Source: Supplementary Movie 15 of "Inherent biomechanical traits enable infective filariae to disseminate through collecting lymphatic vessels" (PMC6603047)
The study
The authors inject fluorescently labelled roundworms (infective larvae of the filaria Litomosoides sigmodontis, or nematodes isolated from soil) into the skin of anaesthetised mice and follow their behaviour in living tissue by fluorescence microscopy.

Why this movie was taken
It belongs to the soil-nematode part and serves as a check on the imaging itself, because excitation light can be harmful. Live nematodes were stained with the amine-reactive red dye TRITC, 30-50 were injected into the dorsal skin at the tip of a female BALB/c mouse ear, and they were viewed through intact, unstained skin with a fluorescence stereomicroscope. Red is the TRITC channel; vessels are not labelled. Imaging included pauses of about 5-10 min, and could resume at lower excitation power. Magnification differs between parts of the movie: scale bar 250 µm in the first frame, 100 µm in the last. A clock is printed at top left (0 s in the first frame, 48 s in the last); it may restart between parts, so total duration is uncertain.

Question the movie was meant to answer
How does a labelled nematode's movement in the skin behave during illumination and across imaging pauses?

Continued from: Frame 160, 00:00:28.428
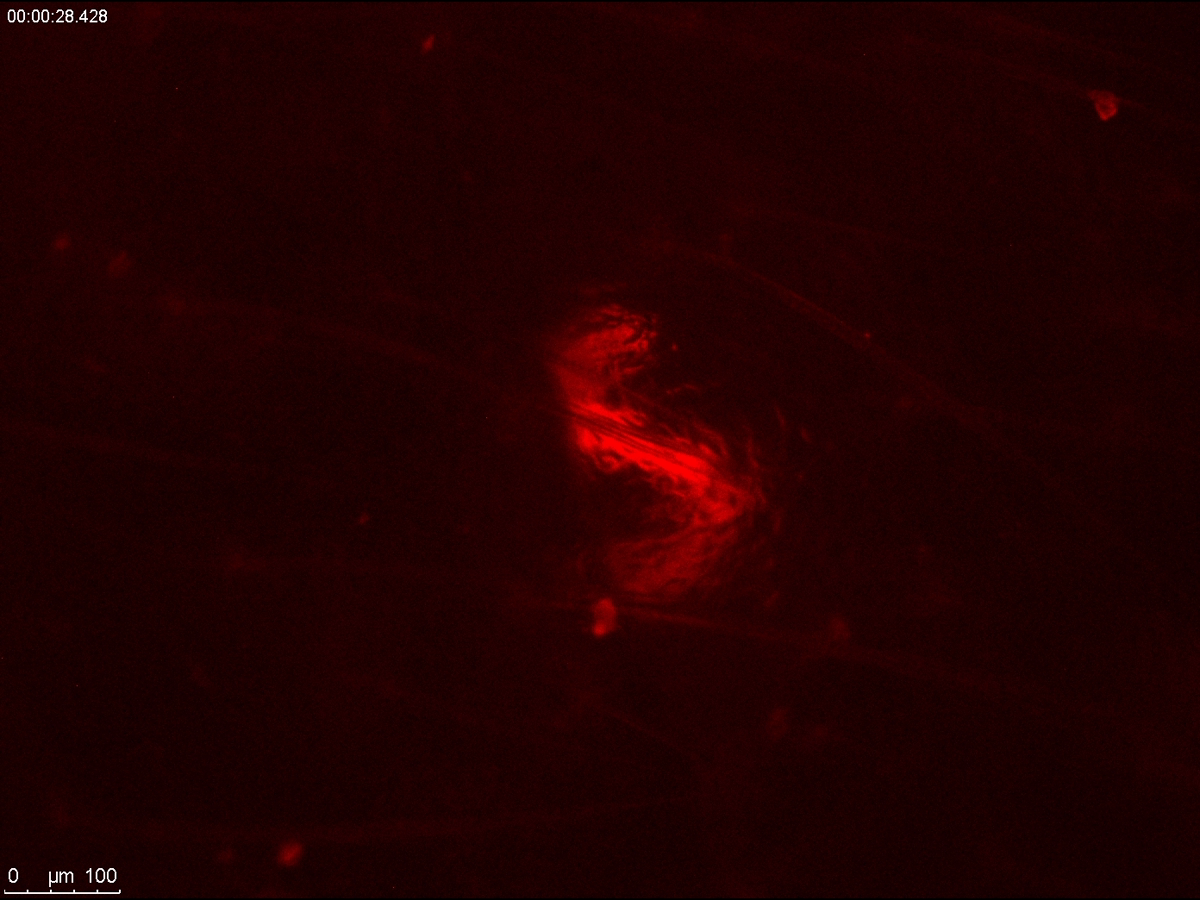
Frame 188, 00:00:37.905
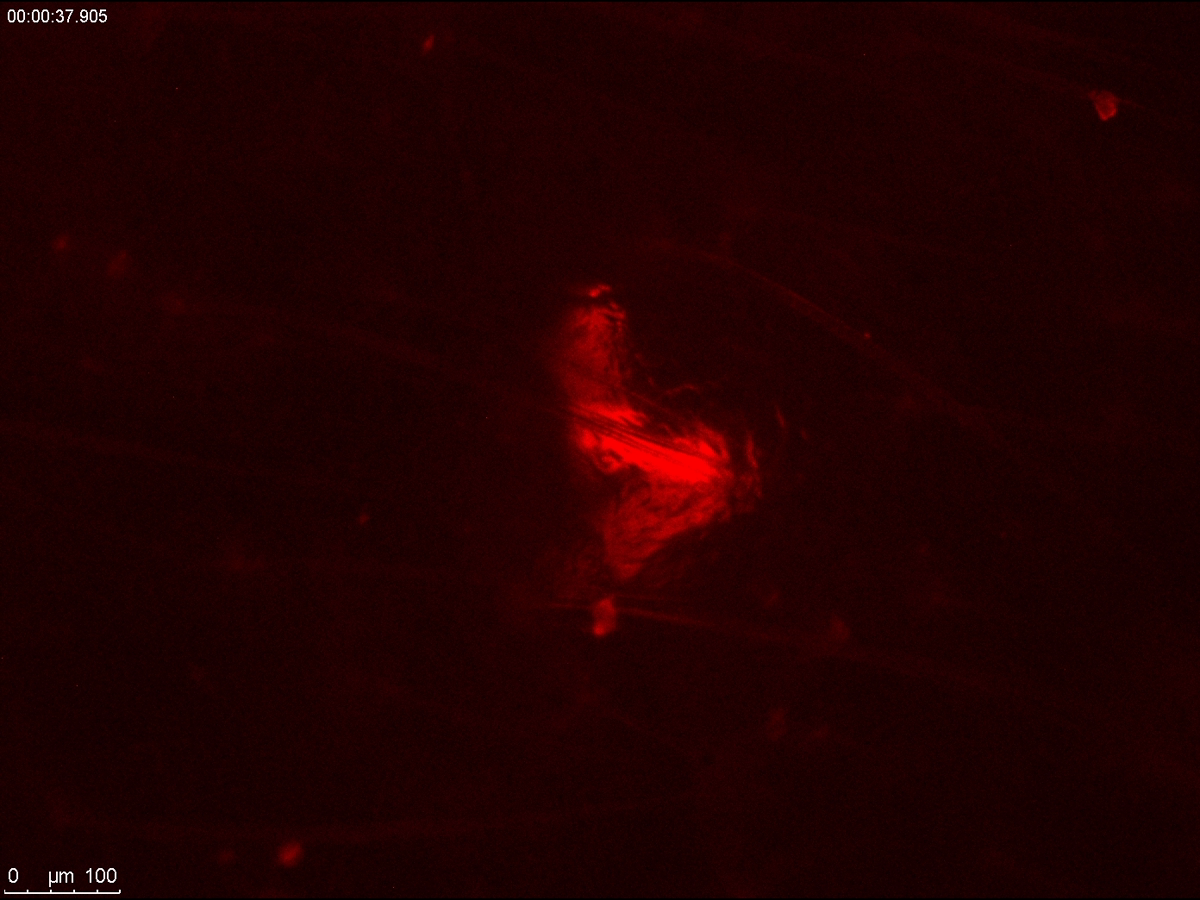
The nematode is still bending in place, but more slowly. The hook at its free end, which earlier opened within about 3 s, stays curled until about 31.5 s and then takes roughly 6 s to straighten. This weakens my reading of a steady 6-7 s rhythm. The straightening could be partly passive, with internal pressure and the elastic cuticle unbending the end as muscle relaxes.

The rest of the body changes first. The limb nearest the skin spot has already narrowed, and the main fold rounded up, by about 31.5 s, while the free end is still hooked. TRITC signal then bulges beside the middle limb. This pose barely changes from about 33 to 36 s, the quietest stretch since the break; by 37.9 s the bulge has faded and the fold is sharp again. A segment probably bunched or rose against overlying tissue, then flattened. The bright tip suggests the free end now lies nearer the surface. Because the limb changes ahead of the free end, the two are not simply moving as one rigid piece.

The slowing may be cumulative light stress, but fatigue or a spontaneous pause would look alike. The fold stays beside the same hair, so there is still no crawling.

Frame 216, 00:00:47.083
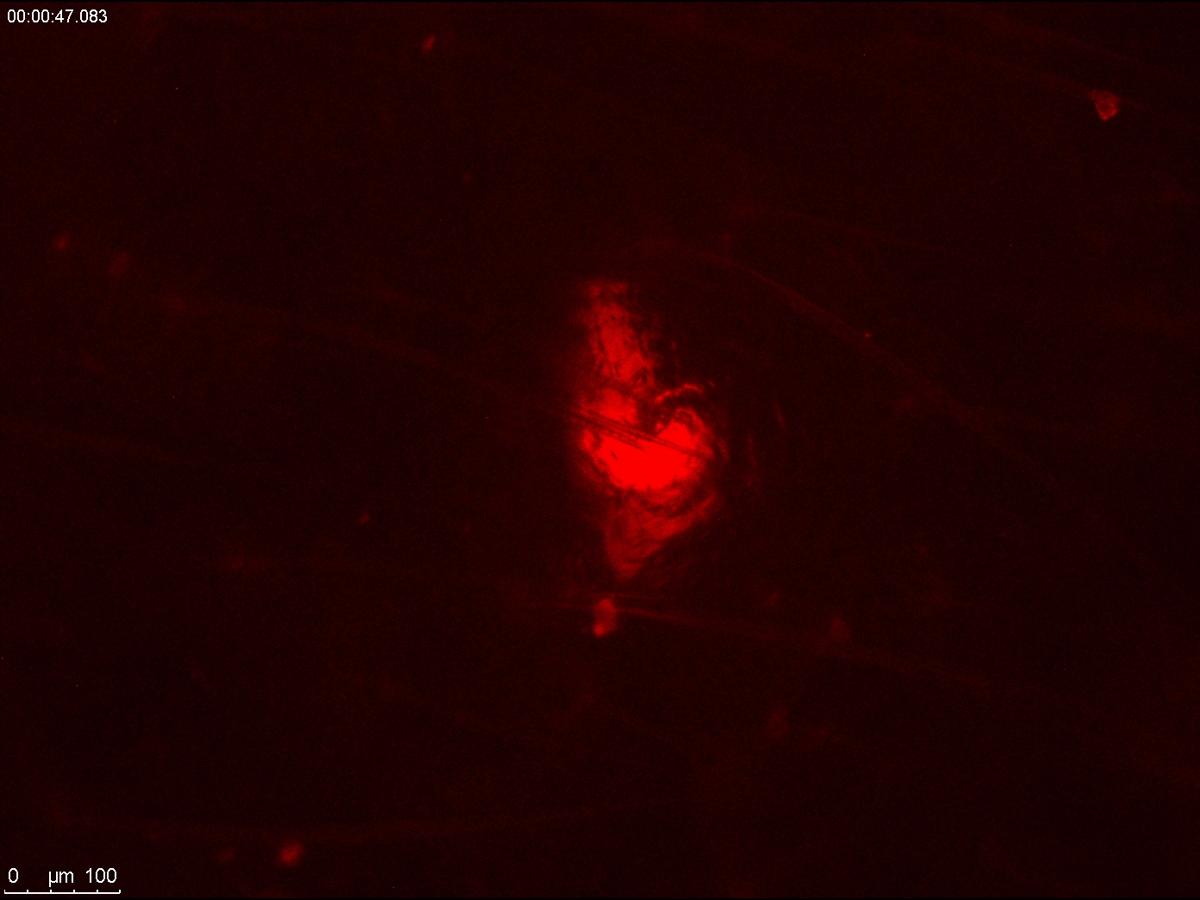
The nematode has speeded up again, so the slow straightening before 38 s was a lull rather than the start of lasting decline. The free end curls into a hook by 39.4 s, holds it until about 42.5 s, then opens by 45.2 s, in roughly 3 s, as in the earlier faster cycle.

The limb nearest the skin spot broadens as the hook forms, then begins to narrow about 1.5-2 s before the end opens. This lag suggests a bend passing between segments, or one muscle group acting after another, more than simple rigid coupling. By 47 s the main fold has drawn back about 30 µm and rounded, while TRITC signal swells in the middle limb. A segment is probably bunching or rising toward the surface there, as before.

The skin spots and hairs stay put, so the worm is bending without net travel. Its changes of shape are smaller than during the strong bend at 15-19 s, so some decline is possible. But repeated bending up to 47 s of light argues against progressive paralysis in this part and supports reversible slowing earlier, although lower power or spontaneous pausing could also explain the contrast.

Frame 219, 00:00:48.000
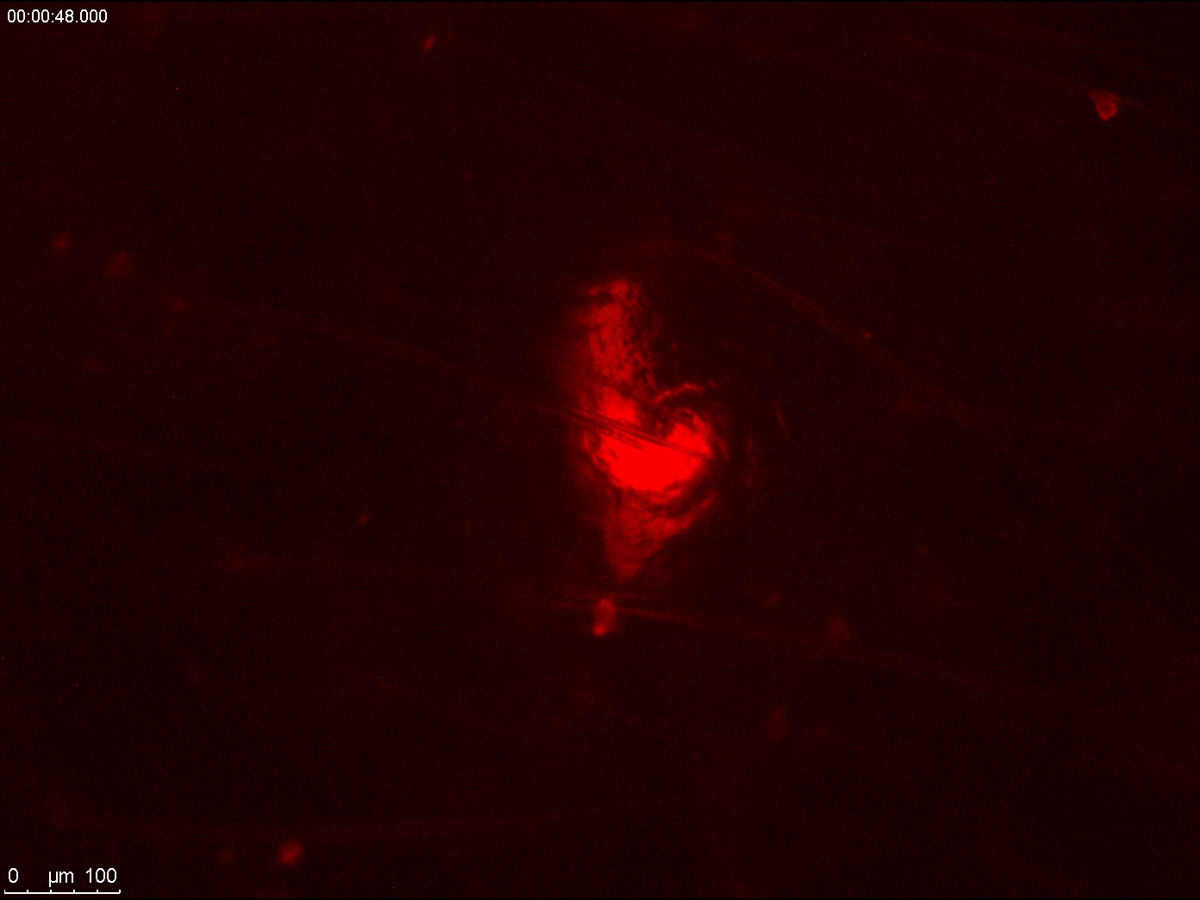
The nematode is still flexing gently as the recording ends. In under a second the tip of its free end shifts about 6 µm sideways while the stretch just behind it bows about 4 µm the opposite way, in small steps, so the end is starting to bend rather than leaning as a whole. The strong TRITC patch in the middle limb moves only about 2 µm. The limb near the skin spot, the spots and the hairs hold still, so this is a local bend rather than ear motion. It is probably driven by body-wall muscle and may be the start of another hook, though the movie stops too soon to tell.

Across the whole movie, the worm nearly stopped at about 19-23 s in the first part, with only faint movement before the cut at 25 s, yet after the break it kept bending for 48 s with lulls but no lasting arrest. If it is the same worm, that fits a reversible slowing, and shows that this exposure neither killed nor permanently paralysed it. It does not prove that light caused the slowing, because there is no dark comparison and power may have differed. During the second part it never crawled away, perhaps because its bends found too little purchase in the skin.

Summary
A nematode moves by contracting dorsal and ventral body-wall muscles against its internal pressure and elastic cuticle, and it advances only if its bends grip the surroundings. Here TRITC, probably bound mainly to cuticle, shows one worm (probably) bending in mouse ear dermis. In the first part, it swings and then snaps into a tight coil at about 6 s, curls again more gently by 14 s and relaxes into a broad C by 18-20 s. It holds this almost still to about 23 s, with only a faint movement of one arm before the cut at 25 s. After the break, the clock restarts and the worm lies folded, its visible centre roughly 150 µm away, though about a quarter of it still overlaps its earlier outline. It flexes by 10 s, and its free end extends by 15-17 s, turning the fold into a Z. From about 15 to 18.6 s a strong patch of signal runs along the middle limb to the fold at about 30 µm/s, the largest movement of this part. The free end then hooks and opens repeatedly, with a lull around 31-38 s, and is starting another small bend at 48 s. The main fold draws back about 30 µm and rounds late on, but the worm never crawls away during either part.

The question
Partly answered. During the first illumination, the nematode slows from wide coiling to near-stillness (about 19-23 s). The first frame after the break (restarted clock, 0.3 s) shows a new posture and position, and the frames from then to 48 s show continued bending. If it is the same worm, the stillness was not death or permanent paralysis, and prolonged illumination did not necessarily stop movement. This fits reversible light-related slowing, but does not prove it: there is no dark comparison, excitation power may have differed, and spontaneous pausing or fatigue remain possible. In a companion movie of the same study (Supplementary Movie 16), another labelled worm froze for about 2.5 s and resumed with no pause in imaging, so a short arrest alone is weak evidence of light damage. Nothing shows when the worm moved during the break, or firmly that it is the same individual.

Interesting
First, the worm changes from mainly one-sided coiling to opposing bends. This could mean a different motor programme, or tissue reshaping the body. I am moderately sure of the postures, but unsure of the cause. Muscle calcium imaging in a transgenic nematode, in matched gels and skin, would help separate these.

Second, patches of strong signal pass along the middle limb toward the fold at about 15-18.6, 21-23 and 24.5-27 s, always the same way. Between 39 and 47 s the limb near the skin spot changes about 1.5-2 s before the free end. I am confident of the passages, which probably reflect bends travelling along the body; which end is the head, and how the passages relate to the limb's lead, are unclear. Faster three-dimensional imaging could measure curvature along the body.

Third, bending yields no crawling in view, yet the worm has shifted across the break. It may lie in a pocket that gives little purchase, have unrolled and refolded nearby, or move more in darkness; I am confident of the displacement, but not of any explanation. Collagen imaging, with brief low-dose snapshots during dark periods and unlit controls, would test these.

